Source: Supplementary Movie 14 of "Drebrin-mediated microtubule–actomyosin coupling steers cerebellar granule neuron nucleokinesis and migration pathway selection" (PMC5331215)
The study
The authors culture granule neurons purified from the cerebellum of 7-day-old mice, film them as they migrate, and test what drebrin, a protein that binds both actin filaments and microtubule plus ends, does in this migration.

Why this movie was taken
It is the control for a tubulin photoactivation experiment; other cells had drebrin disturbed. The neuron expresses RFP-UTRCH-ABD (red, labels f-actin) and photoactivatable EGFP-α-tubulin (green, fluorescent only after activation). A brief 405-nm laser pulse is given to a small region of the proximal leading process, the part nearest the cell body, to put a visible mark on the microtubules there. In the paper's figure of this experiment the cell body is at the top and the leading process points down; the movie is not separately described but appears to have the same layout. Single-panel time-lapse confocal movie, 80 frames, about 15 s apart, for nearly 20 min by the printed clock. Scale bar 10 µm. The exact frame of the pulse is not stated.

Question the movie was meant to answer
What happens to the marked microtubules over time, relative to the cell body and the leading process, in a control neuron?

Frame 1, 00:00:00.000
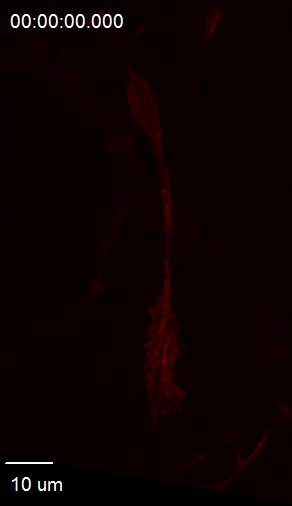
This migrating granule neuron has a spindle-shaped cell body holding the nucleus, a leading process roughly 30 µm long, and a broad, frayed growth cone at its far end. In work on this cell type, migration is saltatory: the centrosome and then the nucleus advance into the leading process. Actomyosin there is thought to supply traction, while microtubules running from around the nucleus into the process connect the cell body to it. Drebrin could couple the two systems by linking actin filaments to growing plus ends; here it is undisturbed.

The experiment asks how the proximal microtubules behave. A mark on the polymer that shifts as a unit would mean the microtubules themselves are moving, whereas fading in place would fit subunit turnover (or bleaching), and rapid spreading would fit free tubulin.

The neuron now appears unmarked, since no activated tubulin is evident. UTRCH-ABD shows F-actin dim in the cell body, stronger along parts of the proximal leading process, and richest in the growth cone, where streaks running lengthwise and out to the ragged margins are probably actin bundles feeding filopodia. The neuron is clearly polarized, but a single frame cannot show whether the cell body is advancing or pausing.

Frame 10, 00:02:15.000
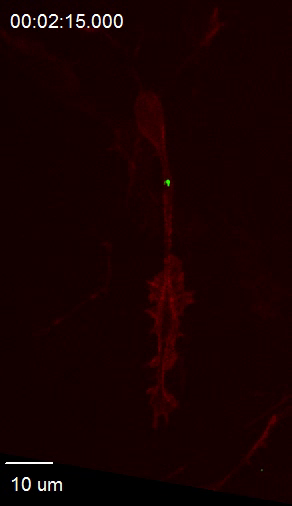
The neuron's cell body is moving forward while the proximal microtubules ahead of it have, so far, stayed put. Activated tubulin first appears as a faint spot around 1:00, so the pulse fell just before it, and is brighter by 1:30. Since then it has stayed compact and held its position along the process, which suggests that much of the visible tubulin is in polymer, because free dimers should spread within seconds.

Mainly between 1:30 and 2:00, the cell body shortens and rounds as its tail is withdrawn, and its centre advances about 2 µm, narrowing the gap to the mark. The F-actin-rich tip at the rear, strongest around 0:45–1:00, is lost with this; rear actomyosin contraction is possible, but myosin is not labelled.

Meanwhile the growth cone remodels without advancing its tip. Broad actin veils spread back toward the cell body, while the distal part thins around lengthwise bundles. Just over a minute of marking is too short to rule out slow microtubule movement.

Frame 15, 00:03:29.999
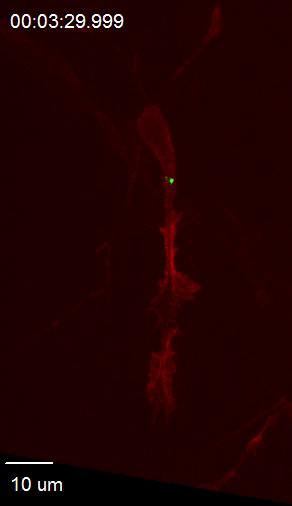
The neuron's cell body keeps advancing into the leading process while the marked microtubules stay behind rather than being carried forward with it. The rear moves about 3 µm, mostly after 2:45, and the front of the cell body swells forward so that its taper now reaches the mark. The activated tubulin shows no forward shift; at most it drifts about 0.5 µm toward the cell body, too little to call transport yet. This argues against the proximal microtubules moving forward in step with the cell body over this interval. The mark also resolves into a bright spot and a fainter one across the process, perhaps separate microtubule bundles spread apart as the shaft widens.

Ahead of it, F-actin reorganizes into two regions. Veils and lengthwise bundles strengthen progressively closer to the cell body, the middle of the growth cone loses F-actin, and the distal part stays rich without its tip advancing. The proximal build-up could support traction, but neither force nor myosin is visible here.

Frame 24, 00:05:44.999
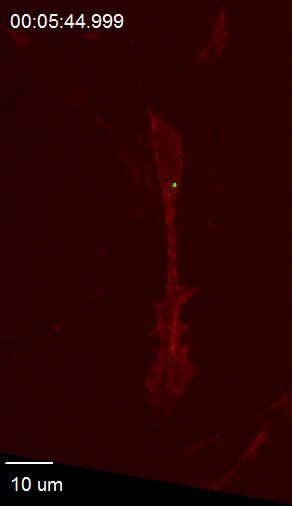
The neuron's cell body advances over the marked microtubules, which now lie inside its front end instead of in the leading process, and then its rear stalls. The rear moves forward nearly 3 µm, almost all of it by about 4:45, and the widest part, probably the nucleus, advances a little further. The mark stays almost in place until about 5:00, then shifts forward by less than 1 µm while the rear barely moves, so the two parts of the cell do not move in step here. The spot stays compact but shrinks, and its faint partner is lost, which fits tubulin turnover, bleaching or a change of focus.

A pointed, F-actin-rich tail re-forms behind the cell body from about 4:15 and is prominent as the rear stops; drag on an adhesion could explain both, though rear contraction is also possible.

In the leading process, F-actin weakens proximally and the shaft smooths, while the middle of the growth cone refills, rejoining the two regions. The cell body advances despite this proximal loss, weakening the idea that the earlier build-up was needed for traction.

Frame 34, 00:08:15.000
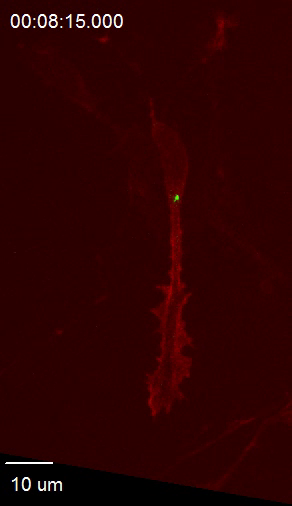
The marked microtubules now move forward ahead of the cell body. The mark advances steadily by nearly 3 µm, about 1.1 µm/min, whereas the rear and the centre of the cell body each move only about 0.6 µm. The gap between mark and cell body centre therefore widens by about 2 µm, and the front of the cell body draws out to a neck where the mark sits. The compact spot fits translocation of polymer rather than diffusion of subunits. Microtubules that move while the bulk of the cell body hardly does are unlikely to be pushed by the nucleus. Pull from ahead by motors or actin flow, or sliding of microtubules, fits better, although no motor is labelled. In other granule neurons, a photoconverted mark on proximal microtubules moves forward even when its link to the nucleus is broken and the nucleus is left behind (PMC11310688). The spot is no smaller than at 5:45, so its earlier shrinkage was probably partly focus.

The tail persists with its tip nearly fixed, so lingering adhesion may be holding the rear back.

The growth cone tip barely advances, so the leading process shortens between mark and tip. Growth cone veils narrow, leaving lengthwise F-actin bundles flanking a dimmer core, where microtubules probably run.

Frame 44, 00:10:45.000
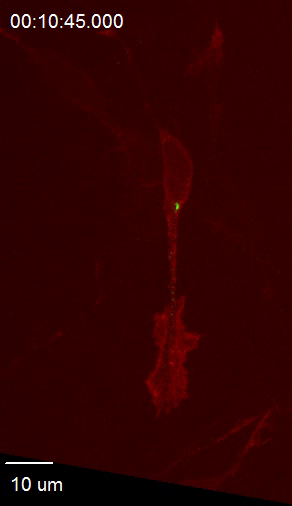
The cell body now catches up with the marked microtubules. The mark slows to a little under 2 µm in 2.5 min, creeping about 1 µm until 10:00 and then quickening to about 1 µm/min, while the cell body moves 2–3 µm, mostly after 9:45. The mark stays at the neck and part of the gap opened before is closed. This alternation, microtubules first and cell body after, resembles the two-stroke cycle known for the centrosome and nucleus of these neurons (PMC4289176), but neither is labelled here. Polymer and cell body are probably coupled, though not rigidly. The compact spot persists, so some of these microtubules turn over slowly. Faint tubulin specks become clearer along the leading process from about 10:00; they could be released, activated tubulin incorporated farther out, or weak background activation.

The tail thins and is largely gone by 10:45, probably as its rear attachment is released or stretched out, which may free the cell body to advance.

F-actin leaves the proximal growth cone between 9:00 and 9:30, concentrating in a compact distal fan, then veils spread partway back toward the cell body. The tip stays put, so the leading process keeps shortening. Movement continues with the shaft's F-actin much reduced, so any actin-based pull need not depend on high F-actin there.

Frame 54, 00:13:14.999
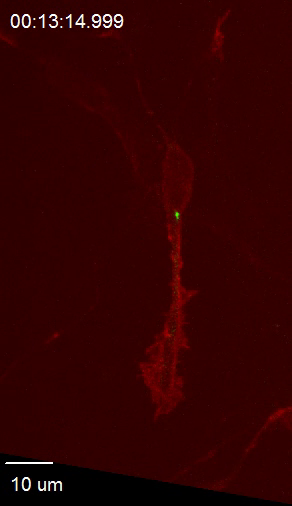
The marked microtubules and the cell body advance and then stall together. Until about 12:15 the mark moves about 1.6 µm, roughly 1 µm/min, while the rear of the cell body moves about 2.7 µm and closes more of the gap. From 12:15 to 13:15 the rear stops and the mark gains only 0.2–0.3 µm. Advancing and stalling together supports mechanical coupling, but does not show what drives it. The mark remains compact at the neck, so some of this polymer persists more than 12 min after activation.

The rear of the cell body rounds up as its last taper is drawn in. A fine F-actin-containing strand now shows more clearly behind it, so the tail noted as largely gone may survive as a thin trailing process, unless this belongs to a neighbour.

F-actin recovers along the leading process, which gains small lateral protrusions, while the broad proximal veils of the growth cone narrow into spikes, mostly after 11:30. The tip hardly advances. Faint tubulin specks now lie along the dim core between lengthwise actin bundles, consistent with microtubules there, though background activation remains possible.

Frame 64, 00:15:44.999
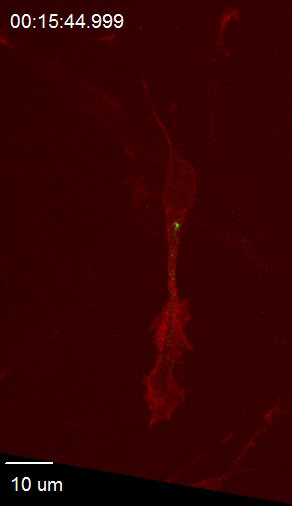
The marked microtubules and the cell body resume and advance together: the mark moves a little over 2 µm at a fairly even pace, about 0.9 µm/min, and the cell body moves about the same distance, so the gap between them hardly changes. The mark remains at the neck, still compact though it varies between a spot and a short streak, so some of this polymer persists about 15 min after activation.

Behind the cell body, the F-actin-containing strand brightens and now runs continuously into the tapering rear, making a trailing process of this neuron much more likely than a neighbour's fibre.

The leading process loses F-actin and side protrusions again, while veils fill the proximal growth cone. After 15:14 its middle narrows, leaving two F-actin-rich lobes joined by a thin neck, much like the pattern near 3:30. The growth cone tip now advances too, by about 2 µm from about 14:30, keeping pace with the mark, so the leading process stops shortening. Because actin remodels in repeated waves while the microtubules move steadily, their movement does not simply follow local F-actin abundance, although actomyosin force remains unmeasured.

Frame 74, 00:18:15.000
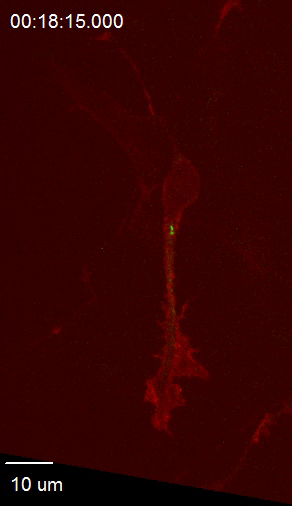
The neuron pauses, and the marked microtubules then start forward while the cell body stays at rest. Both hold still until about 17:30; the mark then advances about 1 µm by 18:15, while the cell body shows little net movement and the gap between them widens. The shared pause fits coupling and saltatory migration, and the mark moving first favours pull from ahead over push by the nucleus, though the shift is small. The mark still sits at the neck, compact though sometimes split into a short streak along the process, so part of this polymer survives more than 17 min after activation.

Behind the cell body, the trailing process becomes beaded and its F-actin fades near the rear, perhaps from thinning or loss of focus.

The growth cone refills its narrow middle by 16:15, and from about 17:00 a lateral F-actin spike widens into a triangular veil as the proximal veils shrink to spikes. The tip gains about 1.5 µm, so the leading process does not shorten. Exploration at the growth cone therefore continues while the cell body rests. Tubulin specks remain along its core.

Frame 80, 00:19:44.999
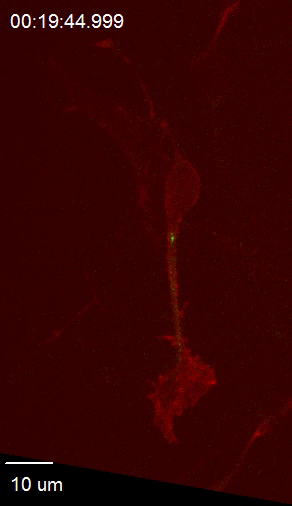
The marked microtubules keep moving forward ahead of the resting cell body. The mark is still until 18:30, then advances nearly 2 µm, mostly by 19:00. The rear of the cell body barely moves, and its front draws out into a longer taper, so the gap between mark and cell body opens by a further 1–2 µm. Neighbours shift too, so some of the absolute movement may be drift, but drift cannot open this gap. Microtubules leading a resting cell body fits pull from ahead better than push by the nucleus, and it repeats what happened between 5:45 and 8:15, although motors are unlabelled.

The mark is smaller but still compact nearly 19 min after activation, showing that some polymer is long-lived. Overall, the proximal microtubules were first overtaken by the cell body, then moved ahead, were partly caught up, travelled with it, and now lead again.

In the growth cone, the triangular veil merges with the distal lobe, forming a broad F-actin fan by 18:45, whose opposite side fills by 19:30. Proximal veils withdraw. The tip gains at most about 1.5 µm, so exploration continues mainly sideways.

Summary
A granule neuron migrates by moving its cell body into a leading process, and this movie follows microtubules marked near the cell body. The mark appears around 1:00. Until about 5:00 these microtubules stay nearly in place while the cell body advances, reaching the mark by 3:30 and enclosing it in its front end by 5:45. The cell body then almost stops and the mark moves ahead, nearly 3 µm by 8:15 against about 0.6 µm for the cell body. By 12:15 the cell body has caught up, both stall for about a minute, and they advance together until 15:45. Both pause until about 17:30, after which the mark leads again by about 2–3 µm while the cell body rests. In total the mark travels about 12 µm and the cell body about 16 µm. The growth cone tip gains only about 3 µm, mostly after 14:30, so the process between them shortens until about 13:15 and then keeps its length. Meanwhile F-actin veils spread and withdraw repeatedly in the growth cone, and a tail stretches behind the cell body into a probable trailing process.

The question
In this control neuron, the marked microtubules move forward as a compact unit, toward the growth cone, after an early phase in which the cell body overtakes them. The movie answers this clearly for the direction of movement: compare 3:30, 8:15, 12:15 and 19:44. It also shows that microtubules and cell body advance at the same overall pace from 5:45 to 15:45 but often in turn, the microtubules leading. Two such leads over a resting cell body favour pull from ahead over push by the nucleus. Drift may contribute to absolute distances, but not to these changes in gap. In the paper's companion movie, a neuron expressing EB3M to disturb drebrin, the mark fades and slips back toward a cell body that does not advance. That supports a need for drebrin-dependent coupling, with one cell on each side.

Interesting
First, the microtubules switch from stationary to moving between about 5:00 and 5:45, just as the cell body's rear stalls behind a re-formed tail. The alternation that follows resembles the two-stroke cycle of centrosome and nucleus. Related work on granule neurons found proximal microtubules moving forward with the nucleus, and leaving it behind when Nesprin-2 is lost (PMC11310688). I am fairly sure of the alternation and unsure of its cause. Labelling the nucleus and centrosome, then acutely inhibiting dynein or myosin II, would test it.

Second, the mark stays compact for nearly 19 min, while faint tubulin signal becomes clearer along the process and into the growth cone core. A stable microtubule population may coexist with one that exchanges subunits. The persistence of some polymer is convincing, but how much is not: background and noise brighten through the movie, so the display may have been rescaled and intensities cannot be compared. The distal signal may also be background activation. Unactivated controls, raw intensities and staining for acetylated tubulin would help.

Third, growth cone F-actin remodels in repeated waves that do not track the cell body's movement, continuing during its pause. Protrusion may be regulated separately from cell body movement. Confidence is moderate, with one cell; correlating F-actin, traction force and cell body speed in many cells would test it.

